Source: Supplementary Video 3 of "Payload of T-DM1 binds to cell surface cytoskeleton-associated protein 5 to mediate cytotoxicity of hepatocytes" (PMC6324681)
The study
The authors ask how antibody-drug conjugates, antibodies carrying a cell-killing drug, affect hepatocytes that have little or none of the antibody's target. The main one is T-DM1 (trastuzumab carrying the maytansinoid DM1).

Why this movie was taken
It belongs to a live-imaging set comparing no treatment, trastuzumab, brentuximab vedotin, T-DM1 and anti-CD22-DM1. Here THLE2 human hepatocytes probably received 100 µg/ml brentuximab vedotin (anti-CD30 antibody carrying the auristatin MMAE), included to control for non-specific uptake. After 45 min at 37°C, rhodamine-conjugated wheat germ agglutinin (WGA, red) was added for 15 min to label cells, which were then washed twice. One panel; white patches are not explained. Leica SP8 confocal, recorded for 30 min in 15 frames (about 2 min apart if evenly spaced). No scale bar or clock visible.

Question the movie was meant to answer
Does the shape, size or surface of the cells change during the recording under this treatment, and if so how?

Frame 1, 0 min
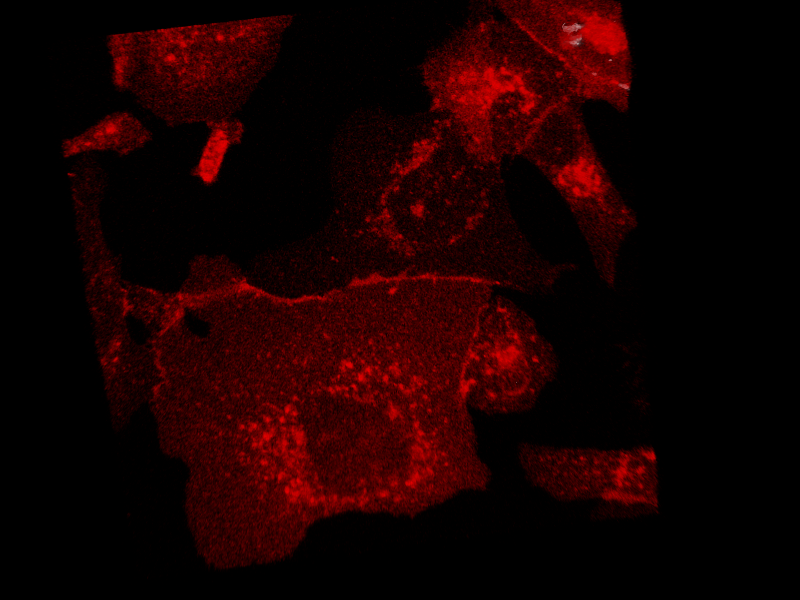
These THLE2 hepatocytes, an immortalised human liver line, are flat, adherent cells whose shape depends on cortical actin, attachments to the substrate and a microtubule network that also carries endosomes toward the nucleus. WGA binds sialic acid and N-acetylglucosamine on surface glycoproteins, so it outlines the plasma membrane and then follows whatever membrane the cells internalise. The treatment, probably brentuximab vedotin, targets CD30, of which these cells should have little or none. Any uptake would therefore be mostly non-specific, and in other cells lysosomal proteases free MMAE, which blocks tubulin polymerisation. The movie asks whether such exposure, already about an hour old, disturbs cell shape or surface.

At the start the cells look well spread and attached. The large cell keeps a broad, thin sheet with no obvious blebs or rounding, and WGA is strongest along its border with the neighbouring cell, where two membranes probably abut or overlap. WGA-positive puncta crowd around its dim nuclear region, and around that of the neighbour, consistent with endocytosed label gathered near the nucleus; that would suggest microtubule transport was working during loading, though tubulin is not labelled. Some cells are smaller and brighter, perhaps thicker or less spread. The straight outer edges are limits of the imaged volume, not cell margins.

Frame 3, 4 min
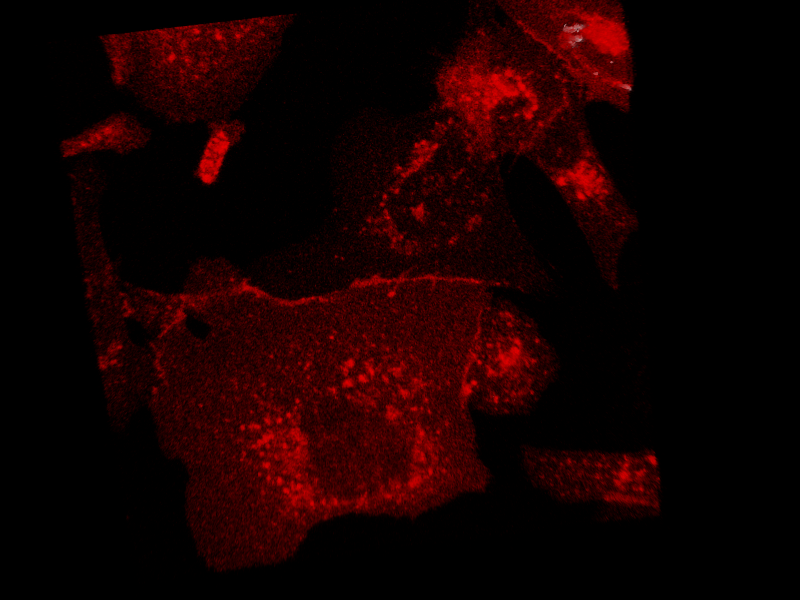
The hepatocytes mostly hold their shape, but thin margins are being remodelled. The faint neighbour above the large cell has probably withdrawn part of its sheet: the tongue that narrowed the lower end of the oval gap between cells is almost gone by 2 min, and by 4 min fine strands trail from that margin, perhaps retraction fibres left on remaining adhesions. The bright perinuclear cell above it also pulls in its free edge. Where that cell, the elongated cell and the cell carrying the white patches meet, the continuous membrane thins by 4 min and breaks into strands. The strand near the upper tip of the oval gap was already there at 0 min. Actomyosin contraction with local loss of adhesion would do this in minutes, as in ordinary cell motility, so it need not be a drug effect. Some fading of the faintest membrane could exaggerate it.

The large cell keeps its outline and border, without blebs. WGA puncta around its nucleus look rounder and more distinct, and the small cell beside it loses its curved membrane lines, leaving scattered puncta. Continued endocytosis and endosome fusion could explain both, though a small focus shift could too. Puncta remain perinuclear, giving no sign of dispersal.

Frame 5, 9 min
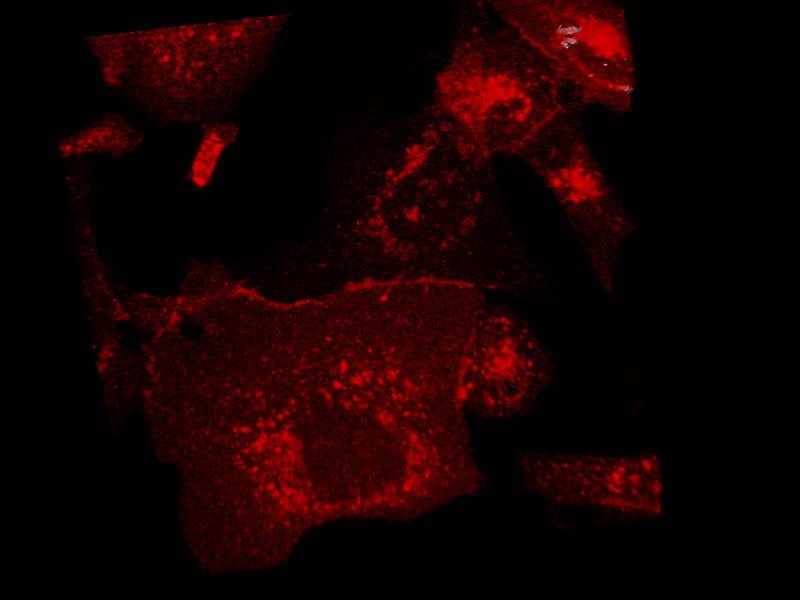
The hepatocytes remain spread and attached, with remodelling confined to a few contacts and margins. The cells mostly shift in the same direction, so this is largely drift of the sample, not migration. A gap is opening where the bright perinuclear cell, the elongated cell and the cell carrying the white patches meet: the thinned, stranded membrane there becomes a dark opening by 9 min, probably because thin margins are pulling apart. The tip of the oval gap also extends slightly, while the strand beside it fades but does not clearly release. The bright cell's contact with the elongated cell stays straight. Its free edge draws in only a little further. The large cell's border with the small cell fades, through loosened overlap or a focus change.

The small cell's curved lines return at 6 min, so their earlier loss was probably focus or vesicle movement, not lasting fusion. By 9 min the area they enclose begins to lose its WGA signal, leaving a small dark spot. This may be a fluid-filled vacuole or a deeper, unlabelled part of the cell coming into view. WGA puncta shuffle and clump but stay around the nuclei, as expected if microtubule-based positioning persists. No blebbing or rounding has appeared, so there is still no clear toxic response.

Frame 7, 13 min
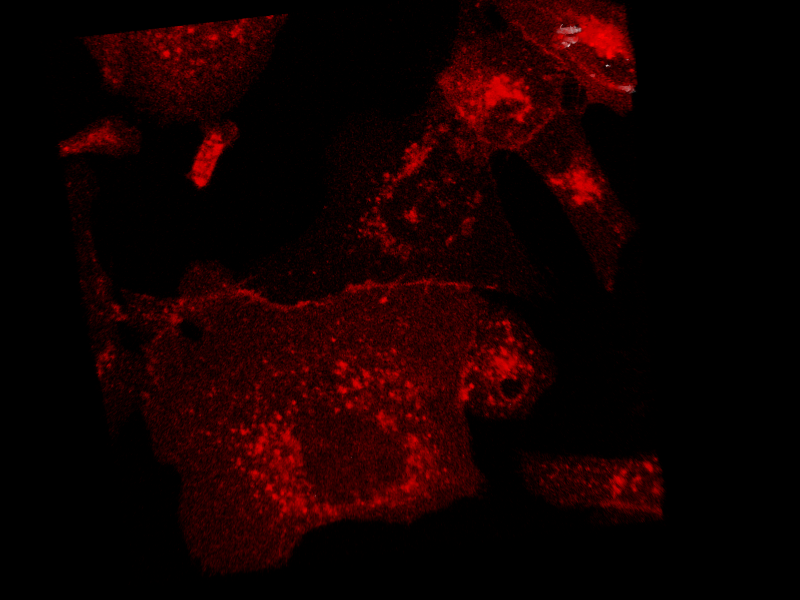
The small cell beside the large hepatocyte is developing a round, dark cavity. The spot seen at 9 min becomes a WGA-rimmed ring by 11 min and a nearly black disc by 13 min, several times larger in area. Its rim widens only slightly, so the darkening mostly fills a space that curved membrane lines already outlined. A swelling vacuole, such as a macropinosome or fused endosomes, would look like this if washed medium left its lumen dark. So would an opening through a thin part of the cell, or the cell's own unlabelled nucleus coming into view as label over it is lost or leaves the imaged depth. One cavity does not establish a drug effect.

The bright perinuclear cell's WGA-labelled compartments look more compact, and its contact with the elongated cell stays close to straight. The dark gap beside that contact more than doubles in area, probably as neighbouring margins keep separating. The large cell stays spread without blebs, and its WGA puncta remain perinuclear, so whatever produces the cavity is not affecting all cells alike.

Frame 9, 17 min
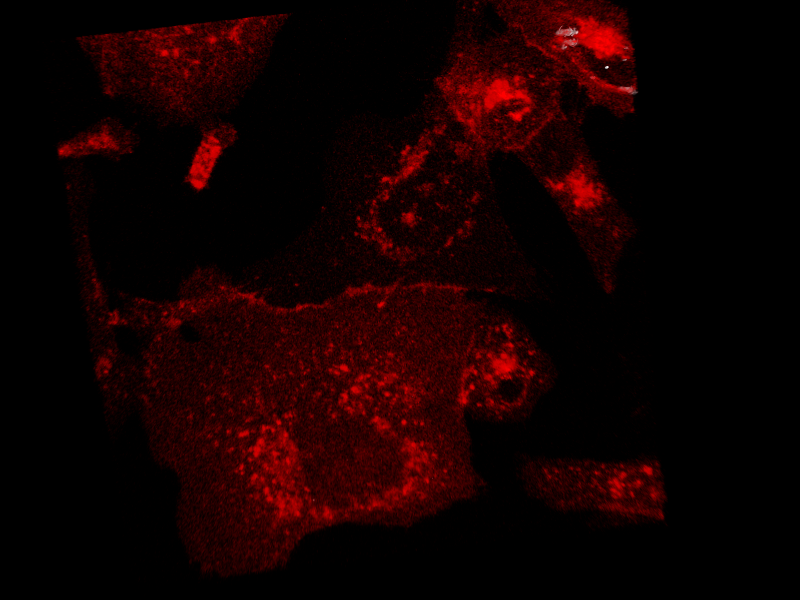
A second cell is now developing a dark region. In the cell carrying the white patches, WGA signal falls between its bright perinuclear mass and a curved, labelled line, leaving a dark, lens-shaped area by 17 min. Its place beside the perinuclear compartments fits a nucleus from which overlying label is being lost, by internalisation or because the upper surface is leaving the imaged depth. A cavity or tear is also possible, since the cell is cut by the edge of the volume.

The cavity in the small cell is still enlarging, though more slowly, gaining about half again in area from 13 to 17 min while its WGA rim becomes less crisp. Fluid uptake or fusion with nearby endosomes could do this, but so could gradual exposure of that cell's nucleus. The cell stays attached, and its other WGA-positive compartments gather into a tighter, brighter cluster beside the cavity.

The bright cell's contact with the elongated cell stays nearly straight, and the border between the small and large cells shows no clear change. The gap beside the bright cell's contact widens further, with fine strands across it. WGA compartments remain perinuclear. The large cell keeps its spread outline without blebs, so general surface collapse is still absent.

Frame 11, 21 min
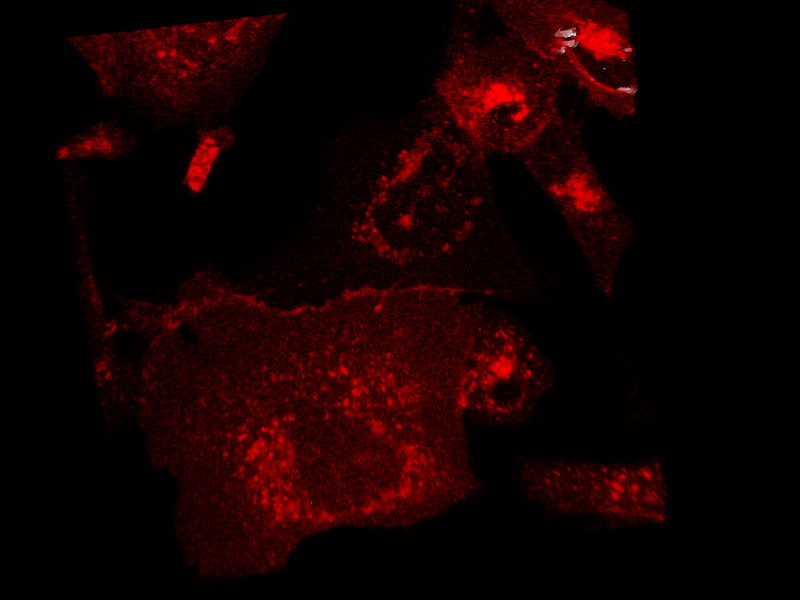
The small cell's cavity keeps enlarging slowly, adding about a fifth to its area from 17 to 21 min. It widens sideways and looks flatter because the clustered WGA compartments press against one side, but its lumen stays nearly as dark. Continued fluid entry into a vacuole would explain this, as would further loss of label from over a nucleus. The small cell's border with the large cell fades slightly, so a small focus or depth shift could contribute.

The bright cell's endosomes keep rearranging: the WGA mass becomes a compact cap with a curved arm hooking around a clearer pocket, probably part of the nucleus. The cap brightens while labelled sheets elsewhere do not, as expected if surface label continues to be drawn inward, although losing membrane from above it could also brighten it. The contact with the elongated cell now bows outward and blurs, perhaps because the bright cell's margin is rounding. The gap beside it widens a little more, still crossed by strands.

The dark lens in the cell with the white patches grows, bounded by a sharper labelled line. In the faint cell, puncta stay around the nucleus. The large cell remains spread without blebs, so there is still no shared toxic shape change.

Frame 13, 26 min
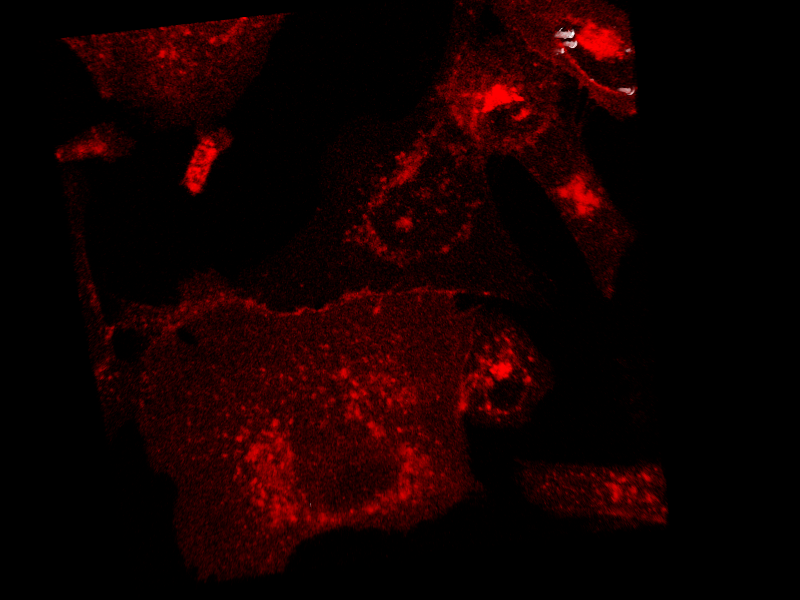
The small cell's cavity enlarges again and becomes rounder, with an area almost half again as large at 26 min as at 21 min. WGA-positive puncta sit around its rim. A vacuole still gaining fluid could do this, but other cells are now darkening beside their perinuclear compartments too. From 24 to 26 min the large cell's nuclear region loses WGA signal while its flat sheet and perinuclear puncta keep theirs, and the pocket under the bright cell's cap darkens in the same interval. The label over these nuclei is either being cleared from the upper surface or leaving the imaged depth. This makes an exposed nucleus a stronger alternative for the small cell's cavity as well.

The small cell's border with the large cell remains visible, so that contact persists. In the bright cell, the arm of WGA-labelled compartments thins and partly separates from the cap by 26 min, as expected if endosomes keep moving and exchanging membrane. In the large cell, puncta reshuffle but still surround the nucleus, and a tiny dark-centred ring among them at 24 min does not last. Its outline stays spread without blebs, so no general shape change has appeared.

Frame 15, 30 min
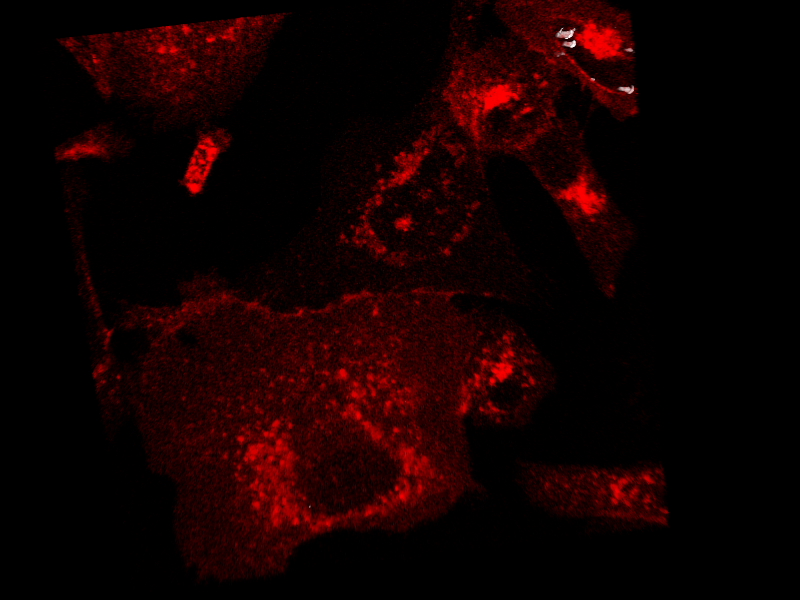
The hepatocytes end the recording spread and attached. The main change from 26 to 30 min is continued loss of WGA signal over nuclei: the dark area in the large cell grows to about three times its size at 26 min, and the bright cell's pocket darkens almost as strongly. The faint cell's nuclear region changes little. This is a steady continuation, not an abrupt switch. It fits the upper cell surface leaving the imaged depth, or label over the nucleus being cleared, and does not require a burst of endocytosis.

The small cell's cavity is at its largest, covering nearly a tenth of that cell, but has almost stopped growing and its rim is less complete. It is darker than the other nuclear regions yet not as empty as the gaps between cells, so a vacuole and an exposed nucleus both remain possible. The small cell's border with the large cell fades by 28 min, and the bright cell's contact with the elongated cell looks blurred and more bowed.

The bright cell's arm of WGA compartments is reduced to short pieces, perhaps through endosome movement. Endosomes remain perinuclear, giving no sign of gross microtubule disruption, and no cell blebs, rounds up or clearly shrinks. Little MMAE may have been taken up or released so far; later toxicity remains possible.

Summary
THLE2 hepatocytes hold a flat shape through actin, adhesions and microtubules. WGA marks their surface glycoproteins and the membrane they internalise. Puncta already surround the nuclei at 0 min and stay there to 30 min, probably endosomes held by microtubule transport, though neither structure is labelled separately.

Remodelling is local. The faint cell loses a thin tongue in the first 2 to 4 min, leaving fine strands, and the bright cell draws in its free edge, mostly by 9 min. A gap opens from about 4 to 6 min where the bright, elongated and white-patched cells meet, and the gap between the large cell and its thin side neighbour grows about 2.5-fold. Perinuclear WGA in several cells becomes compact and brighter while sheets dim, probably through continued endocytosis plus bleaching.

Dark areas also appear beside perinuclear compartments: in the small cell from 9 min, the white-patched cell from about 13 min, and the large and bright cells from 24 min. The small cell's enlarges until about 26 to 30 min. The later ones probably show nuclei losing the label that lay over them.

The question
The cells show no general change in shape, size or surface. The large cell's outline area stays within about 3% of its starting value and the small cell's within about 4%, with no blebbing or rounding. Total labelled area falls by about 9%, partly through fading.

The other movies, identified by file order, give this meaning. The untreated and trastuzumab cells also stay spread and remodel their margins, and their labelled area falls by about 11% and 6%. The T-DM1 and anti-CD22-DM1 cells retract onto long fibres, with rounded blebs, and lose about 26% and 20%. The cells here therefore resemble the two movies without drug and not the DM1 conjugates. With one field per treatment, varying depth and few complete cells, subtle effects and toxicity after 30 min remain untested.

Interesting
1. The small cell's cavity may be a swelling vacuole or its own nucleus coming into view. I am confident that it enlarges, but unsure which it is. The nucleus is plausible because similar dark areas grow beside perinuclear compartments here and, in the trastuzumab movie, over a nuclear region; so such darkening needs no drug. A nuclear dye, fluid-phase dextran and z-stacks would separate these.

2. The dark lens in the white-patched cell grows from about 13 to 30 min, and the large cell's nuclear region darkens from 24 min. Cells also shift unequally across the field, as could happen if the culture moved through the imaged depth, which would remove upper surfaces from view. Clearing of surface label over the nucleus is the alternative. Refocused stacks with a membrane dye that is not internalised would test this.

3. The gaps beside the side neighbour and the bright cell's contact widen, with strands across the latter. I am confident of the widening, although fading exaggerates it. The untreated cells open gaps crossed by similar strands, so ordinary retraction is the simplest reading. Labelled actin and paxillin in several fields, with and without treatment, would test it.

